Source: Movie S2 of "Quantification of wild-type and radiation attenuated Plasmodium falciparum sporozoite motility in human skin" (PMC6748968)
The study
The authors inject Plasmodium falciparum sporozoites, isolated from mosquito salivary glands, into the dermis of human abdominal skin explants. They film them by confocal microscopy and compare untreated with radiation-attenuated parasites using custom tracking software.

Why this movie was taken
It is the example for the radiation-attenuated group (20 krad, caesium source, given to the intact salivary glands on ice); a separate movie shows untreated sporozoites. The sporozoites express GFP (green) under the pfCS promoter. The injected fluid also contained yellow-green fluorescent 500 nm latex particles, used to find the injection site. The biopsy was sliced and imaged within 30 min of injection, at 37 °C, 40x objective. Single panel, one 2D plane (no z-stack), so parasites can leave or enter focus. 400 frames, about 1.7 s per frame, about 11 min. No clock or scale bar is visible in the first and last frames.

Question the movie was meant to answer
How do individual irradiated sporozoites behave in human skin over time, in path, direction and speed, if they move?

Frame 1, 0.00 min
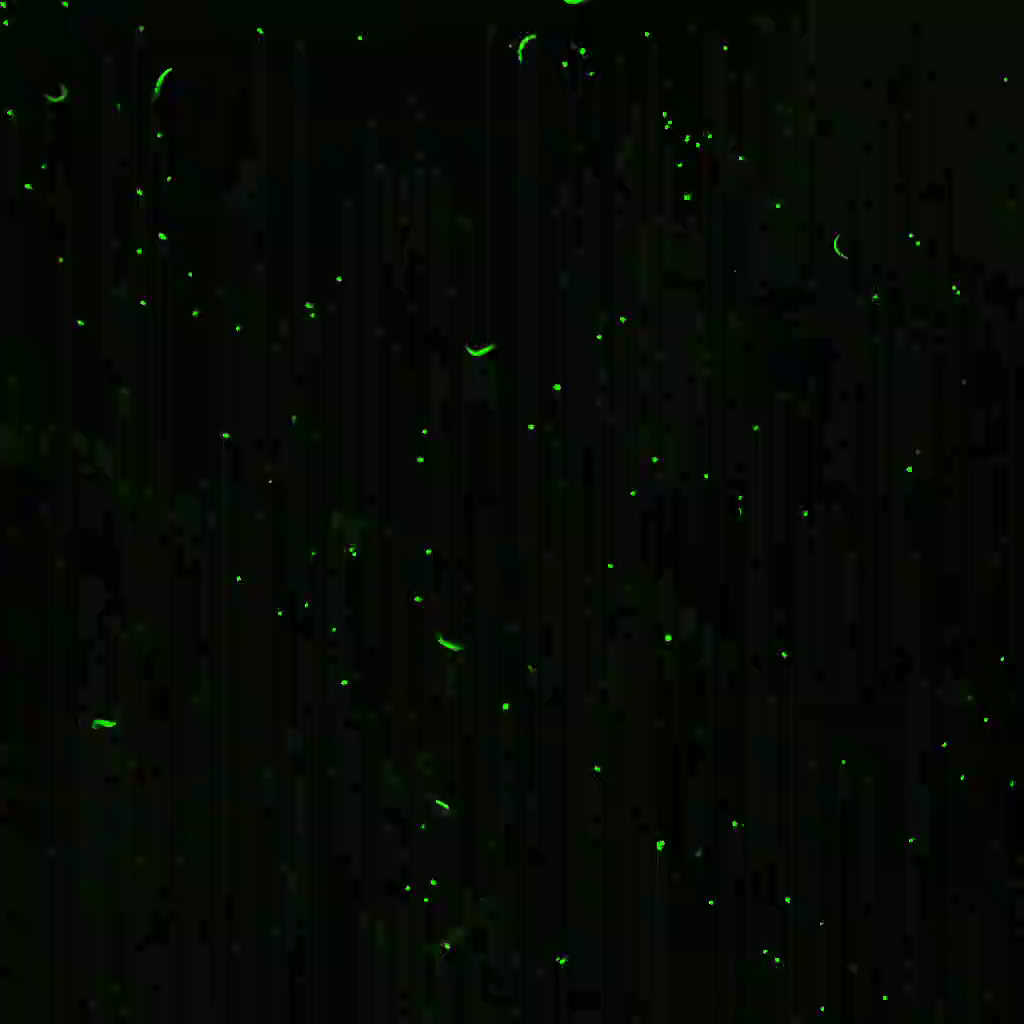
Irradiated *Plasmodium falciparum* sporozoites lie scattered through human dermis, where a mosquito would normally leave them and where they must find a blood vessel to reach the liver. About nine slender, mostly curved cells carry GFP from the pfCS promoter, so the parasites still hold the reporter, although stored GFP alone does not prove that they are healthy. The many small round dots are mostly the co-injected latex particles. They cannot propel themselves, so they can serve as a reference for tissue drift. The dermal cells and collagen around the parasites are essentially unlabelled.

From other work, a sporozoite glides without changing shape much: an actin-myosin motor beneath its plasma membrane pulls surface adhesins such as TRAP rearward, driving the cell forward. Its crescent shape, held by subpellicular microtubules, favours curved paths, which tissue can redirect. Radiation damages DNA and blocks later liver-stage development, but an attenuated parasite probably has to migrate to work well as a vaccine. The experiment asks how much of that gliding survives.

The cells point in varied directions, with no evident common heading. Some are strongly bent and others look short or nearly straight, perhaps because they tilt through the single focal plane. One frame cannot tell gliding from resting parasites.

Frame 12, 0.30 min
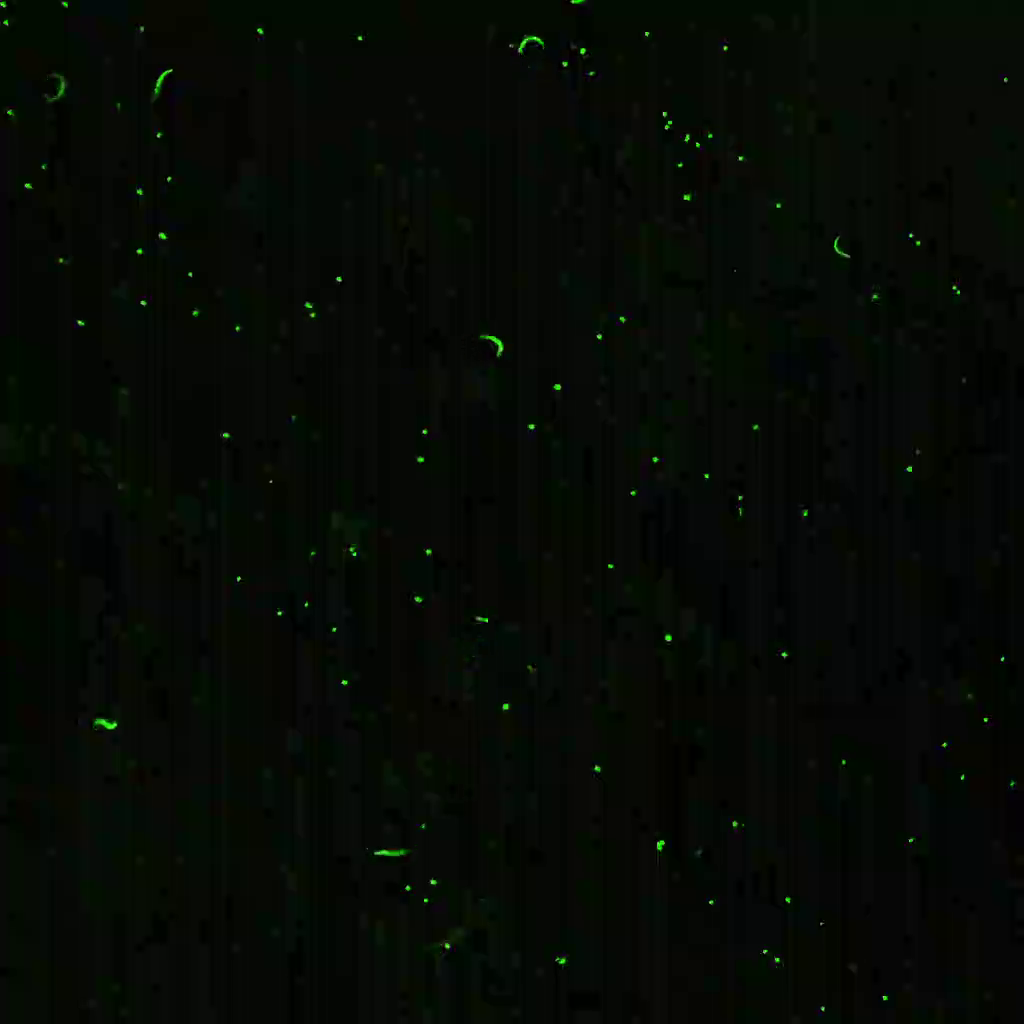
Several irradiated sporozoites are gliding actively, so 20 krad has not abolished their motility. The latex particles hold still, ruling out tissue drift. One parasite runs along its own curvature through a full clockwise loop in about 15 s, and another clockwise glider covers most of a loop. If these cells are about 10-12 µm long, that is roughly 1.5-2 µm/s, within the range known for gliding sporozoites. Their circles stay tight and gain little ground, probably because the crescent shape sets the path where collagen does not redirect it.

A third parasite turns the opposite way, straightening and bending, then shrinks to a short streak, probably leaving the focal plane. Below it, a short cell vanishes and an elongated one appears nearby, perhaps the same parasite returning. This supports tilt as a cause of short profiles.

Others barely travel: one is almost still and another flexes in place, suggesting that it is alive but held or poorly attached. Motility therefore differs between neighbours given the same dose.

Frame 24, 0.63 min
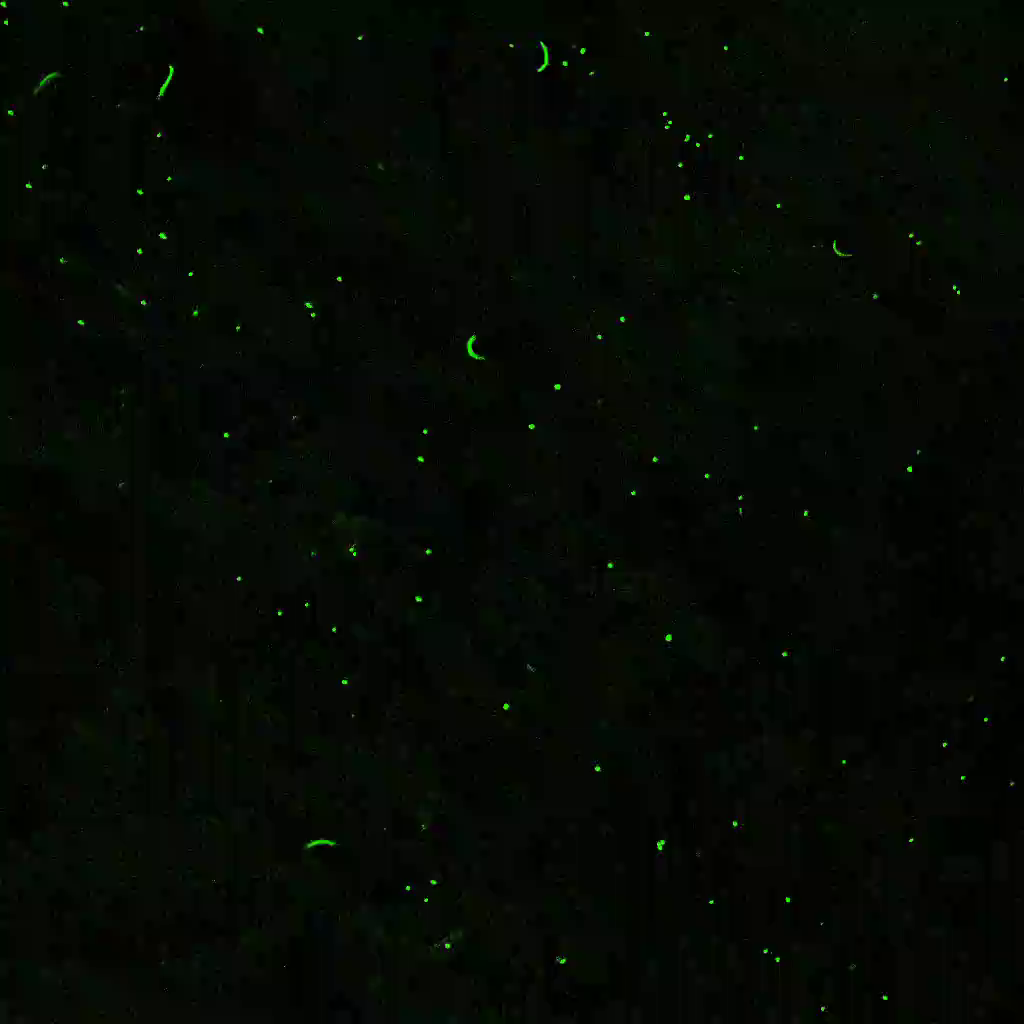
The irradiated sporozoites now show two ways of using the same motor: circling in place and travelling through the dermis. The parasite nearest the upper edge completes more than one further clockwise loop, about 16 s per turn and close to its earlier pace, so its propulsion is sustained. Two other crescents also turn clockwise, but unevenly. The central one lingers, then sweeps through about half a turn, perhaps as its adhesions catch and release. A shared handedness would fit the cell's built-in polarity: on glass most sporozoites circle one way, described as counterclockwise (PMC12606807). The sense seen depends on the side viewed, and three cells are few.

The lower sporozoite instead advances about two body lengths along a nearly straight path, slowing midway and reorienting, probably where matrix guides or obstructs it. At about 1 µm/s net, it gains far more ground than the circlers.

The S-shaped parasite shortens from one end and vanishes, probably threading out of the focal plane. The earlier short streak is also gone, consistent with its exit. Two others gain almost no ground, but the elongated upper-left one changes its bend from one side to the other, so it is held rather than lifeless.

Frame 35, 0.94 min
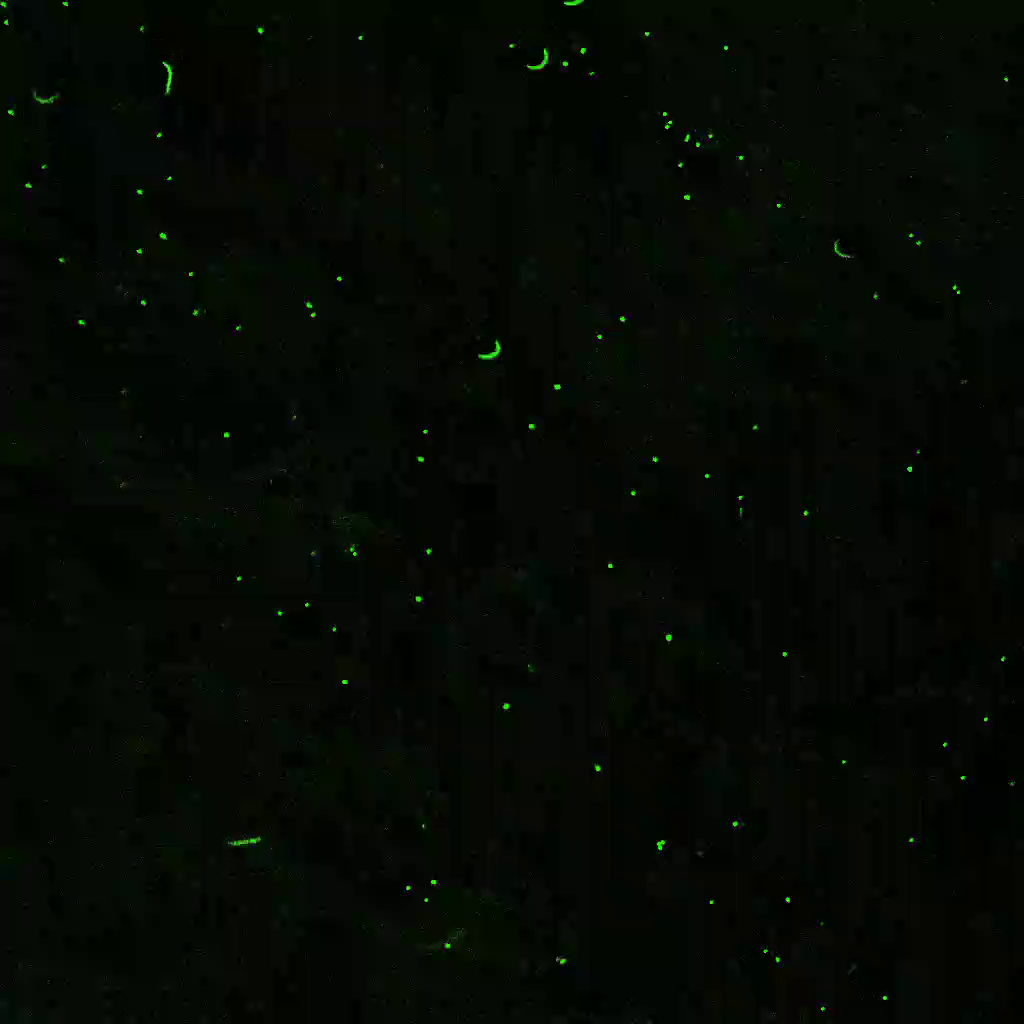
The circling and travelling modes both persist, so each parasite is probably held to its own pattern by shape and local matrix rather than switching at random. The circler near the upper edge completes more than one clockwise loop, again about 16 s per turn. The central crescent and the one in the upper left also turn clockwise, but cover only part of a loop, the latter slowing in its second half. Persistent handedness strengthens the case for built-in polarity, although these are the same few cells.

The lower sporozoite advances about two more body lengths, roughly 1.2-1.4 µm/s on the assumed cell length. Its curvature reverses on the way, it slows while bent, then straightens and speeds up. It may be flexed by collagen as it squeezes through, or rolling about its long axis; one plane cannot separate these.

The elongated upper-left parasite holds its place, then flexes late, so it is stuck but not rigid. The crescent on the far side stays still. At the upper edge a curved sporozoite dips into view again where one was seen at the start and around 0.3 min, crossing in the same direction. It is probably the same cell returning on a circular path rather than a new arrival.

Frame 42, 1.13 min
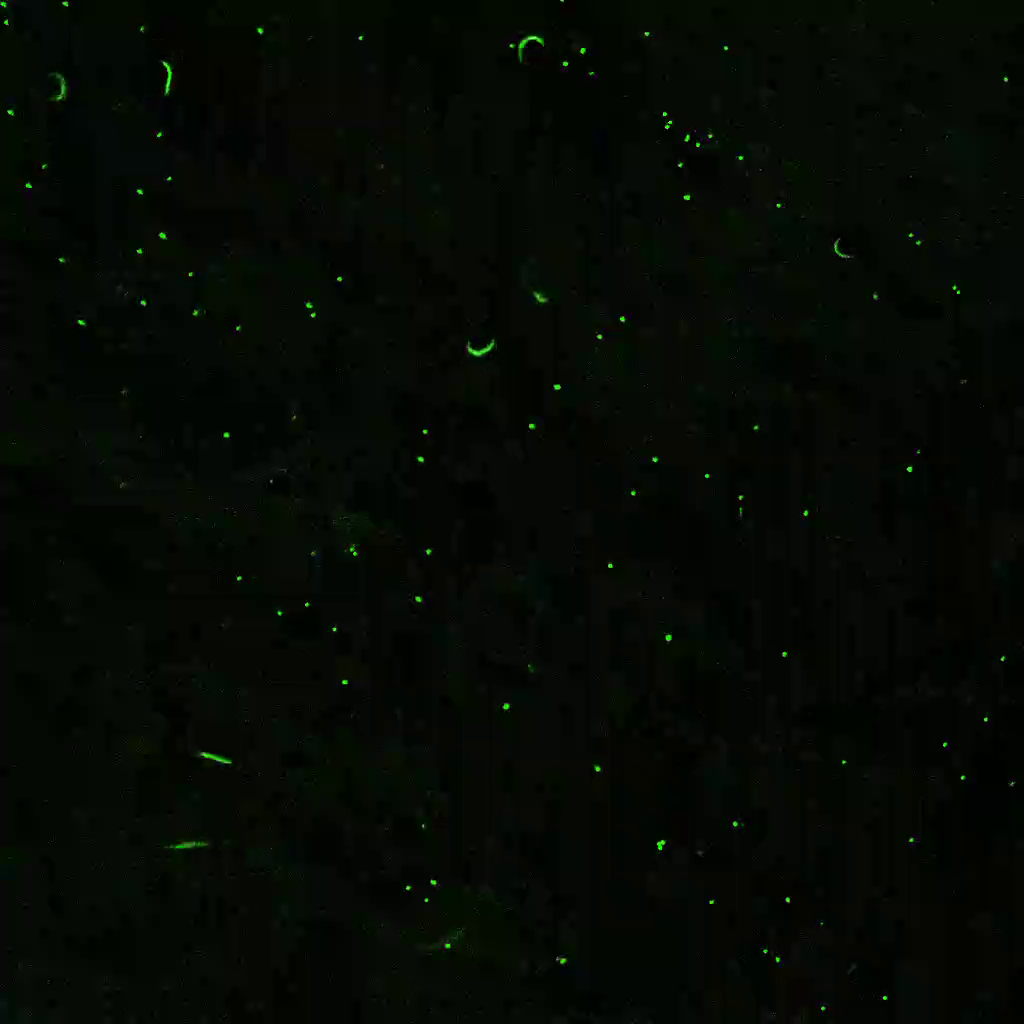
Pace now varies within single parasites even though each keeps its direction, so the motor probably stays on while grip on the matrix changes. The circler near the upper edge hesitates for several seconds, then finishes about half a clockwise turn at roughly its former rate, which qualifies the steady pace noted earlier. The upper-left crescent, slow before, sweeps about three-quarters of a turn clockwise. The central crescent creeps only slightly. Local release and renewed adhesion would fit, though adhesion is not visible here.

The lower traveller glides almost straight for about 1.5 more body lengths, keeping its previous speed, but its signal grows fainter and blurred, probably as it tilts out of focus.

Just above it, another sporozoite emerges as a dot and lengthens from a nearly fixed rear point, as expected if it threads obliquely up or down into the plane. A short profile also appears above the central crescent, perhaps another arrival. The two held parasites barely move, while the one at the upper edge is almost out of view.

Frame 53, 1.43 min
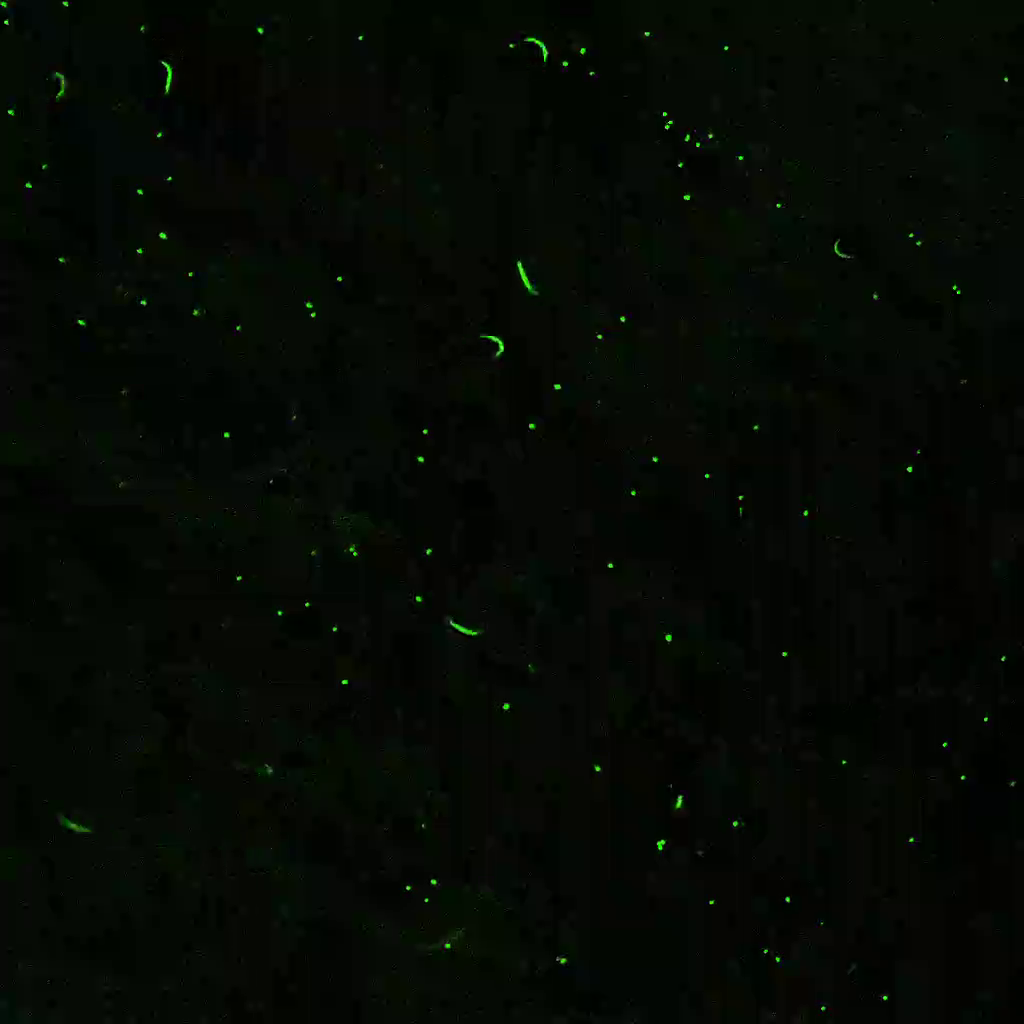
The irradiated sporozoites still move in three dimensions, so many arrivals and losses here are parasites threading through one thin plane rather than starting or stopping. Above the central crescent, the short profile lengthens into a full cell from a nearly fixed rear end, confirming an arrival. A new crescent appears farther below, going from a dot to nearly full length in about 3 s before lingering; that is faster than steady gliding, so it probably swung flat into the plane. The earlier arrival near the lower traveller fades to a trace.

That traveller did not leave as its blur suggested: it weakens, stays near focus and gains about three more body lengths, still near 1.5-2 µm/s.

The circler near the upper edge recovers its roughly 15 s clockwise loop after its hesitation, and the upper-left crescent also completes about one turn. The central crescent sweeps over half a turn, then slows sharply, fitting intermittent grip better than motor failure. The two held parasites remain put.

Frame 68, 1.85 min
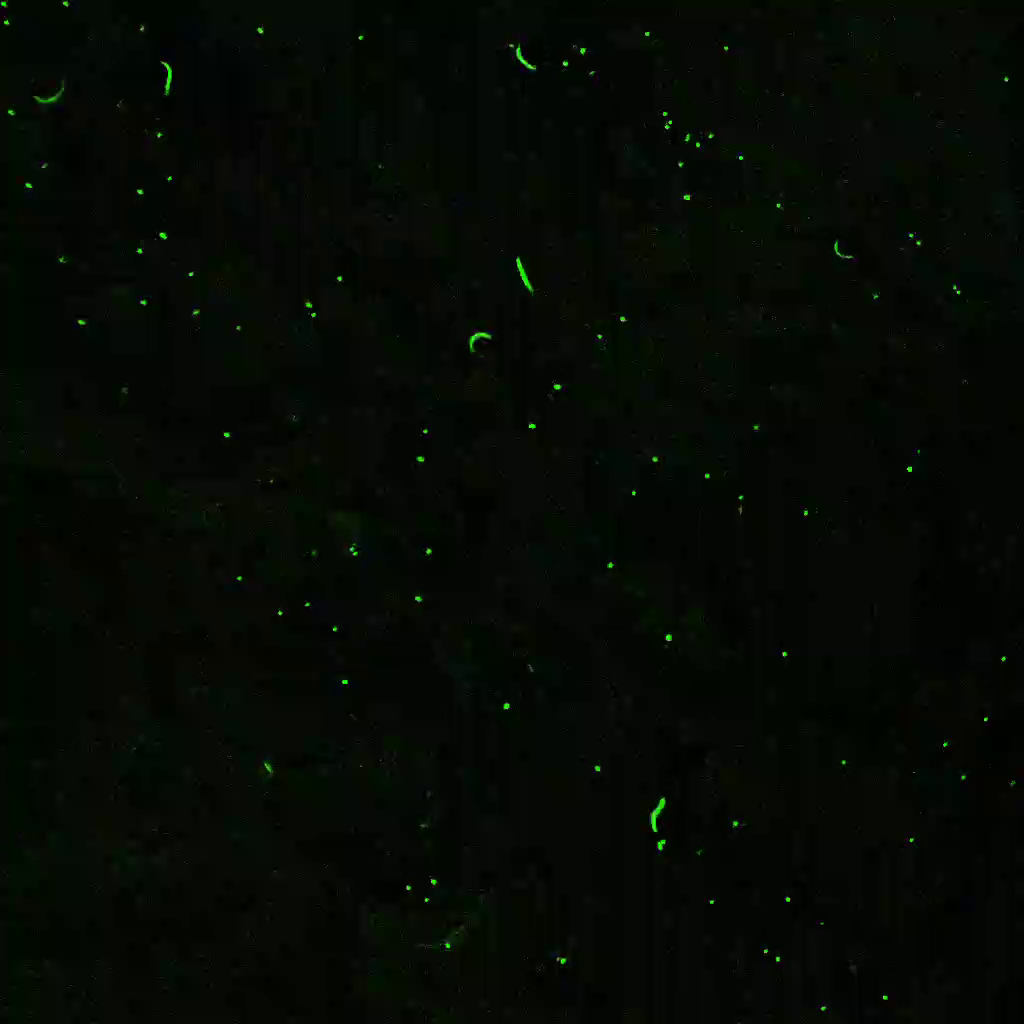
The irradiated sporozoites keep propelling and can still turn sharply, so the dose has not left them rigidly circling. The short profile in the lower dermis lengthens into a whole parasite, noses forward, then doubles back through a hairpin and glides away roughly opposite to its first heading. For a moment the cell folds at the bend, its front descending while its rear still follows. This turn runs anticlockwise, probably forced by matrix, and weakens the idea of one fixed handedness.

The circlers nearest the upper edge and in the upper left again make clockwise loops, in about 16 s and 20 s. The central crescent recovers, sweeping about three-quarters of a turn, which fits a temporary stall rather than motor failure.

The lower traveller slides out of the imaged field sideways, so its loss is not arrest. The recent crescent shrinks toward one end and vanishes within seconds, probably diving out of the plane. The newcomer above the central crescent straightens slightly but stays put, like the two held parasites.

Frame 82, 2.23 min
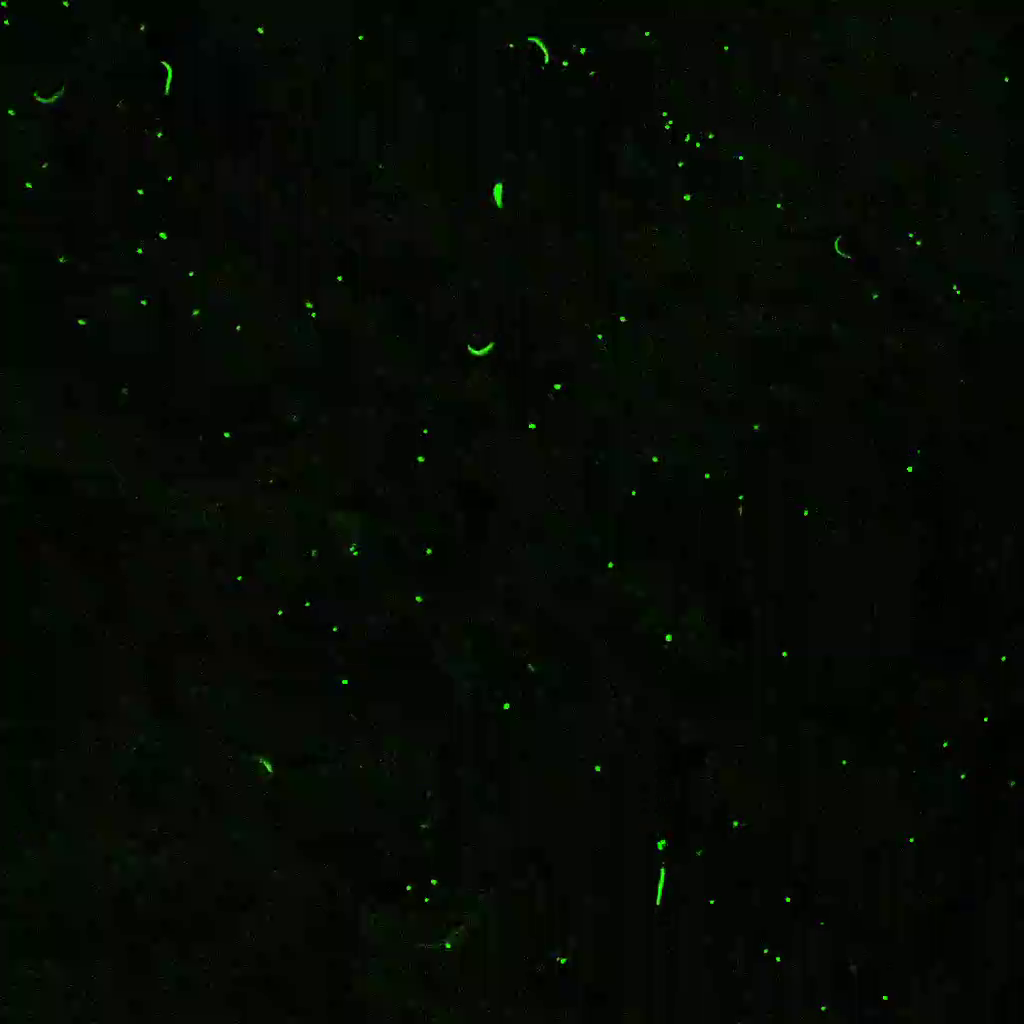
The same irradiated sporozoite can rest, glide and reorient, so an immobile parasite need not have lost its motor. The newcomer above the central crescent, grouped earlier with the held cells, stays put for a few more seconds, then glides straight for about two body lengths at roughly 2 µm/s. It then stops advancing while its rear closes up, leaving a short, thick, bright profile. It is probably turning steeply along the optical axis or folding against matrix; stacked GFP would look brighter.

The parasite that made the hairpin slows and kinks beside a latex particle, then straightens and speeds up beyond it. The particle stays put, so both may lie in a narrow gap in the collagen, which the flexible cell threads.

The circler nearest the upper edge completes about one and a half clockwise turns. The upper-left crescent makes about one, and the central one just over half, more slowly but without a clear stall. The two held parasites hardly move.

